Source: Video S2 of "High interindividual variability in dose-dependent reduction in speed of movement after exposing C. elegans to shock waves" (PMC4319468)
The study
The authors expose wild-type (N2) young adult C. elegans, about 0.9-1 mm long, in liquid in 96-well plates to pulses from a therapeutic shock wave device, then film their locomotion on agar, as a model of blast-related mild brain injury.

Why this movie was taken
It documents the method for moving worms from liquid to agar. Well contents are dripped onto a filter membrane under vacuum suction; the membrane is flipped onto a 6 cm NGM agar plate seeded with OP50 bacteria, then lifted off. The usable first and last frames are greyscale, unlabelled, transmitted-light dissecting-microscope views of an agar surface, with black side borders; other parts may show the bench procedure (not confirmed). There is no fluorescent marker. Shock wave dose, if any, is not stated for this clip. No clock or scale bar is visible in these frames; frame interval and scale are not stated for this clip, and many frames are repeats.

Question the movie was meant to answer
How does the transfer proceed, how long does it take, and what is on the agar before and after it?

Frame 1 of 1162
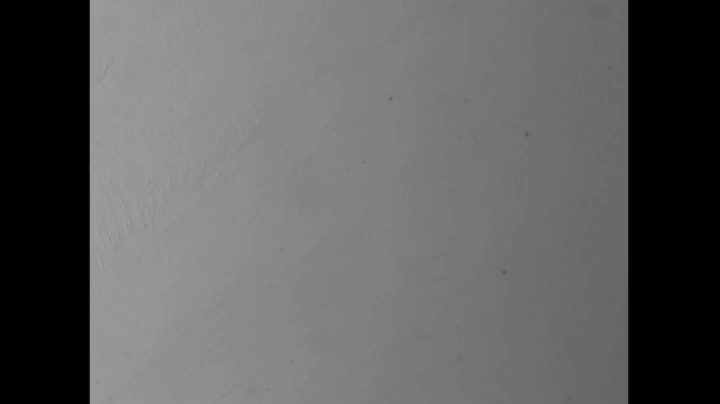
The system is the nematode *C. elegans* and the surface it crawls on: NGM agar seeded with *E. coli* OP50, its food. A young adult moves by alternately contracting dorsal and ventral body-wall muscles, which motor neurons drive through acetylcholine excitation and GABA inhibition of the opposite side. In liquid this produces fast, C-shaped thrashing. On agar a thin water film presses the worm down, and slower S-shaped waves push it forward. Locomotion therefore reads out neuromuscular function, which the study tests after shock waves delivered in liquid. The transfer must move worms between these two mechanical worlds without adding injury or leaving excess fluid in which they would keep swimming.

At this moment the agar appears unoccupied: no sinuous, tapered adult body and no clear crawling track is visible, so this is probably the plate before worms arrive. The fine, roughly parallel ridges at one side are too faint and crowded to be adults; they are probably relief in the agar or at the edge of the bacterial lawn. The few dark specks lack worm shape and are probably debris, although eggs cannot be excluded without a scale. A single frame cannot show movement, so this serves as the baseline for worms deposited later.

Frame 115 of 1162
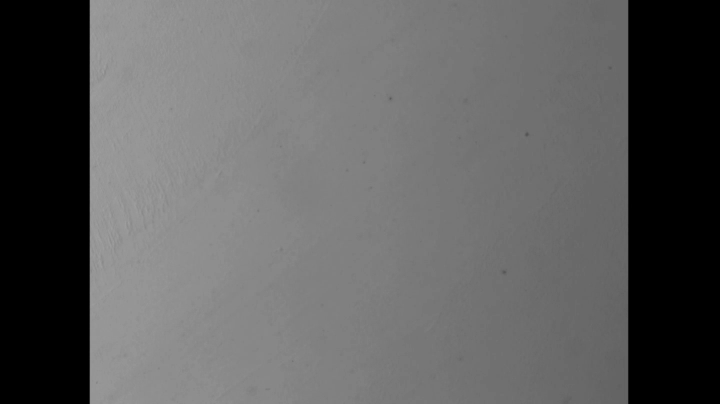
No worm has reached this patch of agar yet: no adult-sized body, crawling wave or fresh track appears at any point in the interval. The ridges and dark specks hold their positions, which supports the earlier reading that they belong to the agar or bacterial lawn, or are debris, rather than being crawling animals. An adult on food usually undulates or at least moves its head within seconds, so one in view would probably have shifted. That argument is limited, because many frames in this clip are repeats and the interval's duration is unknown; stillness cannot exclude eggs either. The bacteria are probably alive and metabolizing, but a lawn grows over hours and would not visibly change here. The plate therefore remains an apparently worm-free baseline, so adults seen here after the membrane is lifted would most likely have come from the transfer.

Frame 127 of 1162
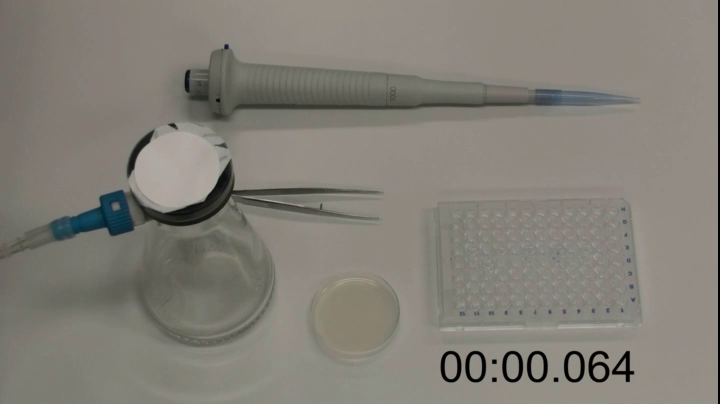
The worms are probably still suspended in liquid in the wells of the 96-well plate, not yet committed to the move onto agar, because the membrane lies bare on the suction flask and the pipette is idle. The agar patch stayed worm-free until the view cut to the bench, so the pre-transfer baseline ends unchanged. Millimetre-long, transparent adults cannot be resolved here, so whether they are thrashing, or even present, is an inference from the protocol.

The design should let suction draw off fluid while the membrane retains animals far wider than typical filter pores. Pressing it onto the agar dish, presumably the OP50-seeded plate, would then leave worms with little more than the thin film that crawling needs. Speed matters because worms exposed on a draining membrane risk drying and mechanical stress, which could mimic injury. A clock reading 00:00.064 now starts timing the procedure, though not necessarily the preceding agar view.

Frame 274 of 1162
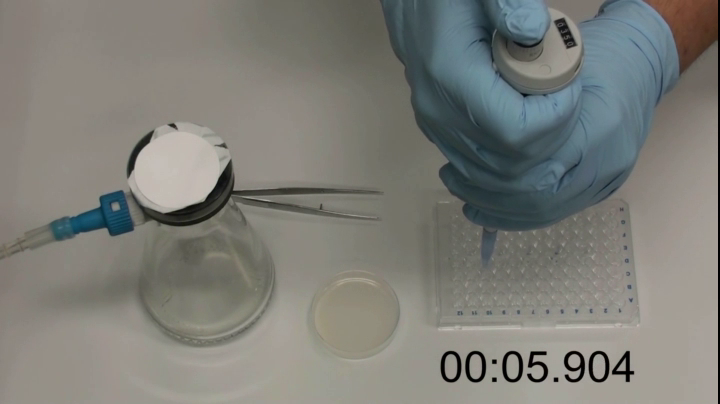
The worms, if this well holds them, are probably being drawn from the liquid in which they can only swim, the first step toward agar. The pipette tip reaches the 96-well plate by about 3.6 s and is still there at 5.9 s. The thumb holds the plunger down until about 5 s and has begun to let it rise by 5.6 s, so uptake is probably under way, although neither fluid flow nor animals can be resolved. The membrane is still bare, so no worm has yet left the liquid phase.

The dial reads 350 µL. A later study by the same group loaded 310 µL per well at roughly 200 worms/mL, or about 60 animals (PMC6043530), so this setting would take a whole well. That makes sense because worms are slightly denser than water and settle despite thrashing, so a partial draw could miss the slow, sunken animals and bias the sample toward healthy swimmers. A young adult is well under 0.1 mm wide and should pass a typical wide-bore 1 mL tip lengthwise. Shear and touch from the flow may still transiently change its movement, so unshocked controls need the same handling.

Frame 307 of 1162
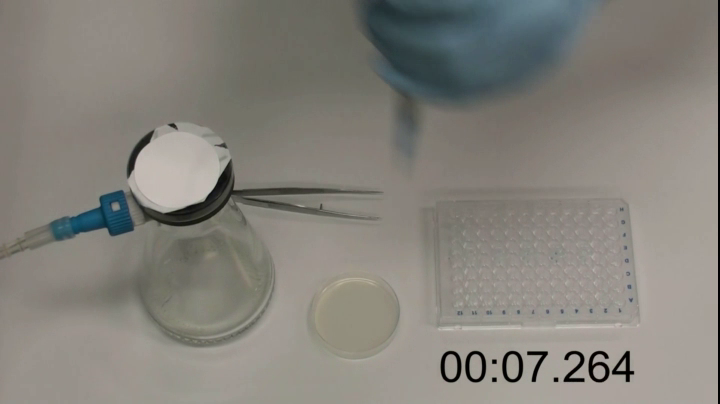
The worms are probably now inside the pipette tip, still swimming in their own liquid and on the way to the membrane. The plunger keeps rising while the tip is in the well, as expected for liquid being drawn up. The tip leaves the well by about 7.0 s and is swinging toward the suction flask at 7.3 s. The membrane stays bare, so no animal has been drained yet. Neither the fluid in the tip nor any worms can be resolved, so uptake remains an inference.

The tip spent a little over 3 s in the well and the plunger took nearly 2 s of that to rise, a slow draw that would limit shear on the cuticle and the touch receptor neurons beneath it. In other work, healthy adults thrash at roughly 1.5–2 Hz, so this carry would span only a few body bends, too short for much sinking, exhaustion or oxygen loss. The likelier problem is loss: worms stick to plastic, and any left in the well or tip would go uncounted. If weakly moving animals are lost more often, the injury measured on agar would look milder.

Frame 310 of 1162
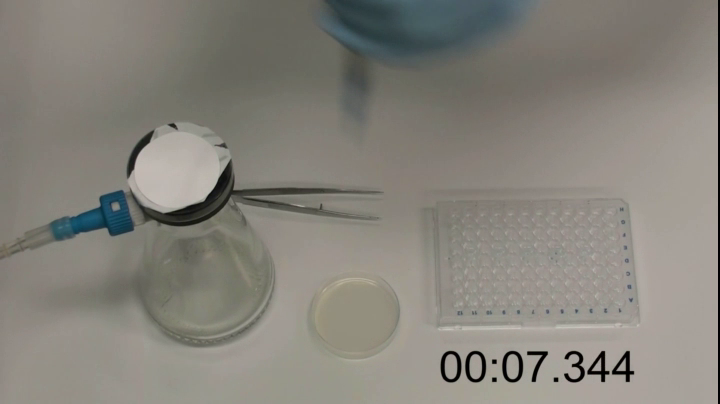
Any worms in the tip are still in transit in liquid and have not yet met the membrane. The clock advances only 80 ms, to 7.34 s, as the pipette swings further from the 96-well plate toward the suction flask, and the membrane and agar dish remain bare. At the typical thrashing rate given earlier, that is less than a fifth of one swimming cycle, so no change in physiology is expected, and none could be resolved at this scale.

The swing itself is probably gentle on the animals. A worm is only slightly denser than its medium, so the surrounding liquid accelerates it almost as a unit and little net force bends or shears its body. Passage through the tip opening and the pull of suction on the membrane are more likely sources of mechanical stimulation, and the second has not begun for these animals.

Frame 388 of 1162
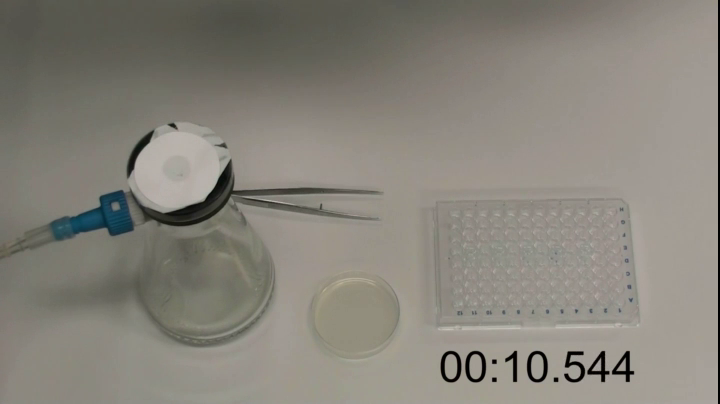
The worms, if the tip held any, have now been set down on the membrane and are losing the liquid they swim in. The tip arrives by about 7.9 s, a wet patch appears beneath it at 8.3 s and reaches its final width by about 9.8 s, and the pipette is gone by 10.5 s. This confirms that the tip carried liquid, as inferred earlier, though worms remain unresolved.

The patch covers only about a third of the membrane's width and does not flood it, so suction is probably pulling fluid through nearly as fast as it drips on; some of the patch may be sideways wicking. As the water thins, surface tension should press each worm against the membrane, hindering thrashing and stimulating its touch receptor neurons. A slow, confined delivery would keep animals clustered for the flip onto agar. The persistent dampness should delay drying, but exposure on the membrane has now begun.

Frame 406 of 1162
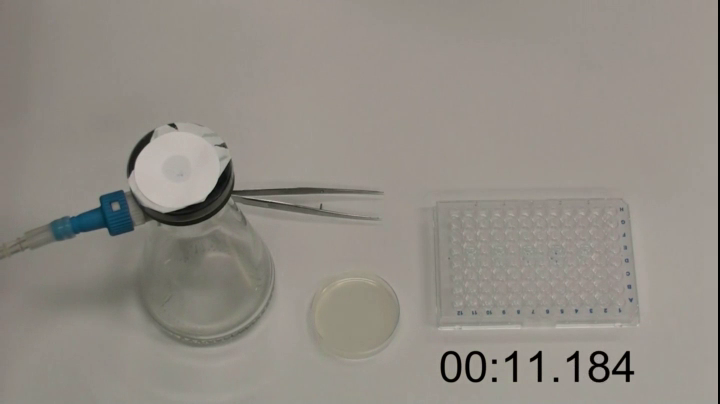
The worms, if they were delivered, are now resting on the damp membrane with no new liquid arriving. Over the 0.64 s to 11.18 s the wet patch neither widens nor visibly shrinks, and the forceps and agar dish stay untouched. The stable edge suggests that sideways wicking has largely stopped, so the animals' area is probably set by where the drops landed.

Free fluid is probably gone or nearly so, but the pores would stay filled and hold a thin film around each worm. That film, with the collagen cuticle, should keep drying negligible over a second, while continued suction may still press on the body. A few tiny dark specks lie within the patch and stay put. They could be clustered worms or debris; an adult would span only a few pixels here, so their stillness does not show paralysis.

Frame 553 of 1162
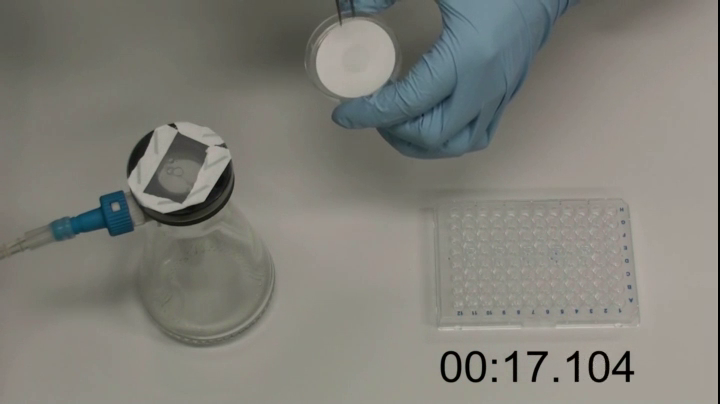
The worms, if the membrane carried them, have now probably met the agar, pressed between wet filter and gel. Forceps grip the membrane's edge by 14.1 s, away from the damp patch where animals should lie, and it is peeling off the flask by 15.2 s, ending suction for these animals. It turns edge-on as it leaves view at 15.7–15.8 s, is being lowered over the dish at 16.1 s and lies flat inside at 17.1 s. The dark specks are no longer visible, consistent with the worm side facing down, although the flip is completed out of view.

Counting from the first wet patch at about 8.3 s, exposure on the open membrane lasted roughly 8–9 s, probably too short for serious drying. Hydrated agar should now renew the film around each worm, while contact and squeezing probably excite its touch receptor neurons. Adhesion to gel versus filter will decide which animals stay behind once the membrane is lifted, so recovery on agar remains unproven.

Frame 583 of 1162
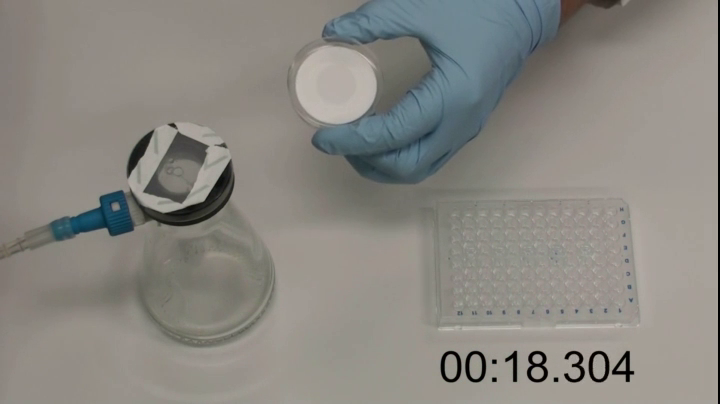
The worms, if transferred, are probably still held between the filter and the agar, now resting there rather than being moved. The forceps let go by 17.3 s, and the membrane stays flat as the dish is tilted toward the camera at 18.3 s, so a capillary film probably holds filter, worms and gel together.

The damp patch widens over this 1.2 s, from nearly two-fifths to about half the membrane's width. The membrane itself keeps the same apparent width, so viewing angle does not explain the spread. With suction gone, the filter is probably taking up water from the agar or spreading its own residual fluid sideways. Either way, the animals should stay moist.

In other work, touch receptor neurons, through MEC-4 channels, respond at both the onset and the release of pressure and adapt rapidly to steady contact (PMC6692131). Steady contact should therefore excite them less than the initial pressing did, and lifting the membrane will probably stimulate them again. No worms are resolved, so release onto agar remains untested.

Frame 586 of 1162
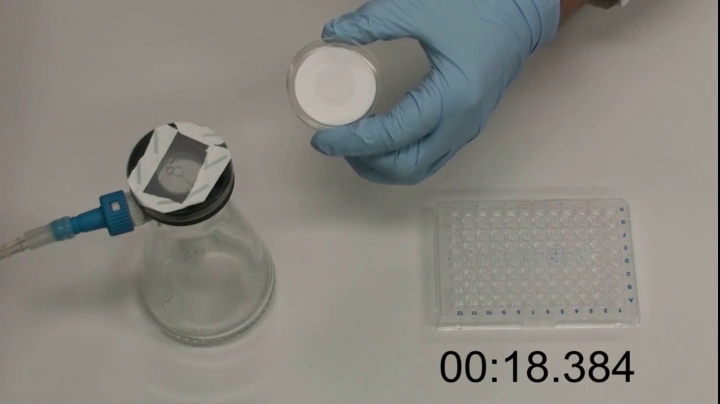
The worms, if present, probably remain held between filter and agar, and nothing clear changes for them. The clock advances only 80 ms, to 18.38 s, while the membrane stays flat in the hand-held dish and its damp patch keeps nearly the same extent. That is too short to tell whether the widening seen earlier is still going on.

In other work, adults on agar take roughly one to a few seconds per body bend cycle, so this interval would cover only a small fraction of one crawling wave even in a free animal. The sandwiched worms are probably also restrained by the filter above. Their switch from swimming to crawling, which depends partly on sensing mechanical load, therefore cannot be judged until the membrane is lifted.

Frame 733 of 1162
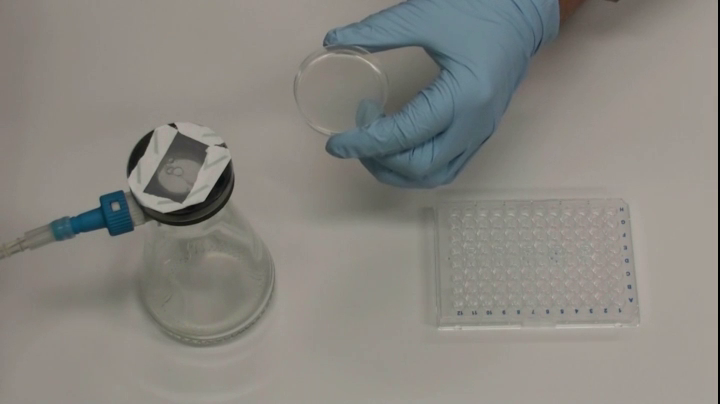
The worms, if they followed the liquid, have probably now been released onto the agar and are free to crawl. The forceps reach the filter by about 20.9 s, have folded it roughly halfway back at about 22.5 s, and have removed it by 23.0 s. The sandwich therefore lasted about 5–6 s, and the trip from leaving the well to open agar about 16 s. The clock runs to 23.9 s and is then gone, so the timed procedure has probably ended.

Before the lift, the damp area kept spreading until its edge could no longer be found, by about 19.5 s, as expected if the filter keeps taking up water from the agar or spreading its own. A wet filter should let go of worms more easily, and peeling from one side should pull on only a narrow strip of animals at a time. Some could still leave on the filter. The lift probably stimulates touch receptor neurons again, so the first movements may include reversals or speeding up that say little about injury. No worms are resolved, so delivery still needs a microscope view.

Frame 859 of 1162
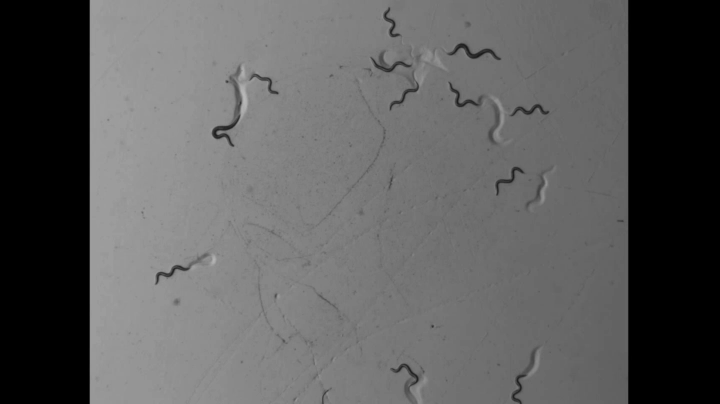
The worms have been delivered alive-looking onto agar and have probably been crawling for some time: about a dozen dark, tapered bodies now occupy an agar surface, and thin tracks already trail behind some of them. If they came through this transfer, the clock, which returned and held at 24.000 s over a frozen bench image, gives its total length. The time from lifting the membrane to this view is not shown. The specks and ridges of the worm-free view do not recur here, so this is probably a different patch or plate.

Most bodies hold several alternating bends, the posture of crawling rather than the C-shape of swimming. Such a pattern needs dorsal and ventral muscle to contract out of phase along the body, so a gross loss of coordination or flaccid paralysis looks unlikely, although one frame cannot show speed or direction.

Worms lie against or just outside pale marks, and several surround the branched one, so the marks are probably leftover fluid or disturbed bacteria where clustered animals were set down. One tightly hooked worm along such a mark may be turning, or still held by the film.

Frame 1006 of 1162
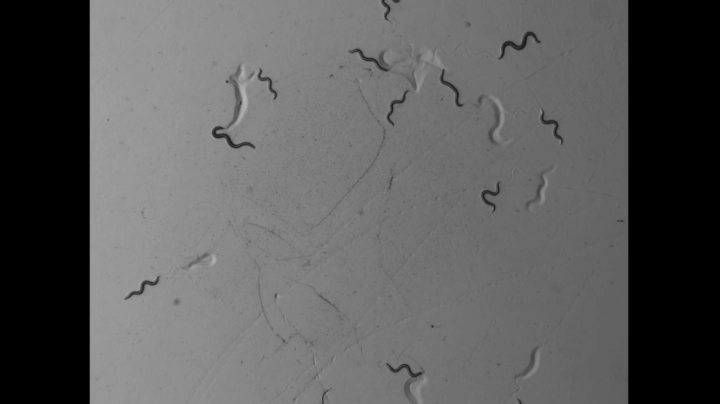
The worms are now crawling, so the transfer has delivered animals with working locomotor circuits. Most move out from the pale deposits, several by roughly half a body length or more, one passing almost entirely out of view, and some leave fine, wavy tracks behind. The tail follows the path cut by the head, so body waves grip the agar with little slip. In other work, forward waves depend on B-type cholinergic motor neurons that sense bending in the body ahead of them, while GABA neurons relax the opposite muscles (PMC6173582).

The hooked worm was probably not held fast: its bend stays in place while its body slides through, drawing the rear out of the deposit. Another worm crawls from its deposit, then folds into a deep bend, probably starting a turn. A third, at the lower edge, first draws clear of its deposit and then backs up by about a fifth of a body length, its tail swinging beside the deposit rather than back into it. Small net progress can thus come from a reversal, which in other work uses A-type motor neurons, and need not mean slowing by film.

Exits point in many directions, which suggests dispersal rather than attraction to a shared cue. Without a known timescale or a dose comparison, this shows coordination but cannot exclude subtle slowing.

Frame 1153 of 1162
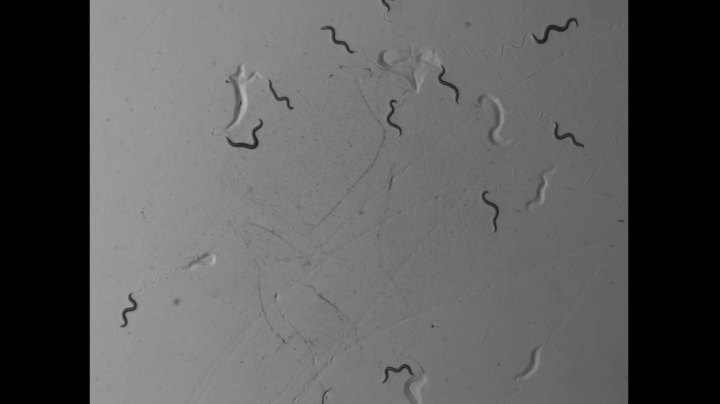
The worms keep dispersing and several are steering or switching direction, so they can do more on agar than repeat a basic crawling wave. The folded worm unfolds with its tail following through the bend and leaves on a new heading, which supports the earlier reading of a turn. The worm from the small isolated deposit swings its path through successive head bends, leaving a wavy track. The formerly hooked worm pulls its tail clear of an imprint of the hook, then bends its head back alongside its own deposit. In other work, SMD head motor neurons are needed for head bending and steering (PMC6010301), and RIV and SMD help shape sharp turns.

Progress is uneven partly because some worms reverse. The worm between the branched and curved deposits backs up by about a fifth of a body length and then crawls forward again, ending almost where it began. The lower-edge worm stops backing, then sends its head out on a new heading. Near the end, the worm below the branched deposit begins to withdraw its head. Short reversals like these are a normal part of crawling and could also be evoked by touch, while other worms advance about half a body length or more. Coordination clearly survives transfer, but without a known timescale or unshocked controls, this variation cannot be assigned to injury.

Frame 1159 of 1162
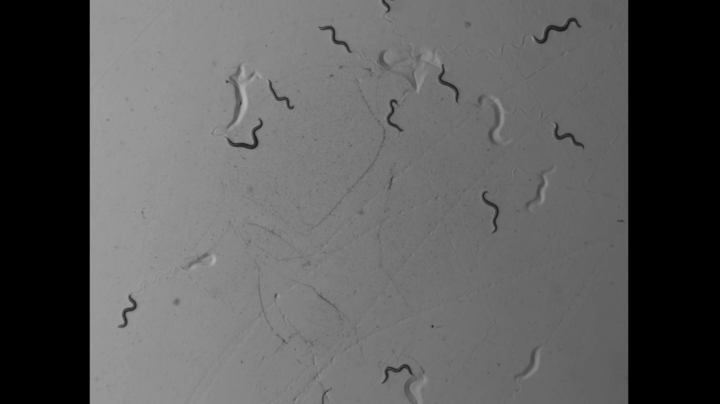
The worms continue through a small fraction of a body wave, most forward and one backward. The worm from the small isolated deposit swings its head sideways while its tail slips only slightly forward along its track, and the worm nearest the upper corner extends its head as its downward curl opens. In both, the bends behind shift much less, as expected when the head sets the next bend and the trunk passes it back within the same groove.

The worm below the branched deposit is instead reversing. Its head pulls back toward the trunk, leaving a faint trace of its former position ahead, and its tail curls into a hook beside the end of its own track, so the wave is now running from tail to head. In other work, A-type motor neurons drive this backward wave and AVA interneurons can trigger it. The withdrawal began just before this interval, so it continues a switch already under way.

The formerly hooked worm and the lower-edge worm barely change, but so short an interval cannot show that they have stalled. The second half of the interval appears to hold repeated images, so its stillness is not a pause by the animals. Most animals remain outside their deposits, and the delivery result is unchanged.

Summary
*C. elegans* adults swim by thrashing in liquid and crawl on agar by passing dorsal-ventral muscle waves along a body pressed down by a thin water film. The transfer moves them between these mechanical worlds. The first agar view was apparently worm-free (frames 1–115). On the bench clock, the pipette tip was at the well from about 3.6 to 6.9 s, with the plunger rising from about 5 s, and liquid wetted the membrane at 8.3 s. Suction probably drained the swimming medium while the membrane retained worms, too small to resolve here. The membrane was peeled off by 15.2 s, lay on the agar by 17.1 s and was gone by 23.0 s; the clock then held at 24.000 s. By frame 859, about a dozen worms lay on agar in mostly crawling postures, near pale marks. Through frame 1159 most crawled off, some leaving wavy tracks; one folded and left on a new heading, and three backed up briefly. Locomotor circuits and muscle therefore worked after transfer, in both directions.

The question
The movie answers this partly, but well for procedure and timing. Liquid goes from well to membrane under suction (frames 274–388), then the membrane goes onto the agar (553–586) and is lifted off (by about 701). The sequence takes about 24 s on the clock, including roughly 15 s from first wetting to removal. Before it, the agar shows ridges and specks but no recognizable adults (1–115); afterward, it holds about a dozen crawling worms, pale deposits and tracks (859–1159). The flip is completed out of view and worms are unresolved on the bench. The two agar views share no recognizable landmarks, so they are probably not the same patch, and the delay between membrane lift and the second view is unknown. Recovery rate, injury from handling and shock-wave effects cannot be judged.

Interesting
1. Four worms' tracks lead back to the branched pale mark, and pairs of worms lie at or trace back to two others. The marks therefore probably show where clustered worms were set down, rather than one filter imprint per worm; the hook-shaped trace appeared as the hooked worm crawled out of its own bend. The study's zero-shock-wave control movie shows similar marks, some running on into wavy tracks. I am fairly sure they are release sites, but unsure whether they are fluid, furrowed agar or displaced bacteria. Dye in the medium and surface-relief imaging would separate these; counting worms against well counts would test losses.

2. Most worms already show crawling waves when first seen. If this view plays at the bench clock's 25 frames per second, which is not stated, the fastest worm bends at about 0.3 Hz and covers about 1.5 body lengths in 12 s; wild-type forward crawling averages near 0.47 Hz in other work (PMC7986531). Crawling is clear, but its onset is not, because earlier tracks show that some time had passed. The switch has been attributed to dopamine and serotonin (PMC9637769), while mechanical load alone can change gait smoothly in a feedback model (PMC8560089). Filming from membrane lift, with *cat-2* mutants (dopamine-deficient), would time it and help separate these.

3. Worms disperse unevenly, partly because some reverse: one backed up and re-advanced, with almost no net gain. The reversals are clear, but their cause is not; touch, residual film, food or individual state could contribute. The zero-shock control movie also has unequal progress, including one small hooked worm that keeps its place throughout, so a slow or stationary animal is not by itself evidence of shock-wave injury. Tracking reversals in known-dose and sham worms, plus touch-insensitive *mec-4* mutants, would separate handling responses from injury.

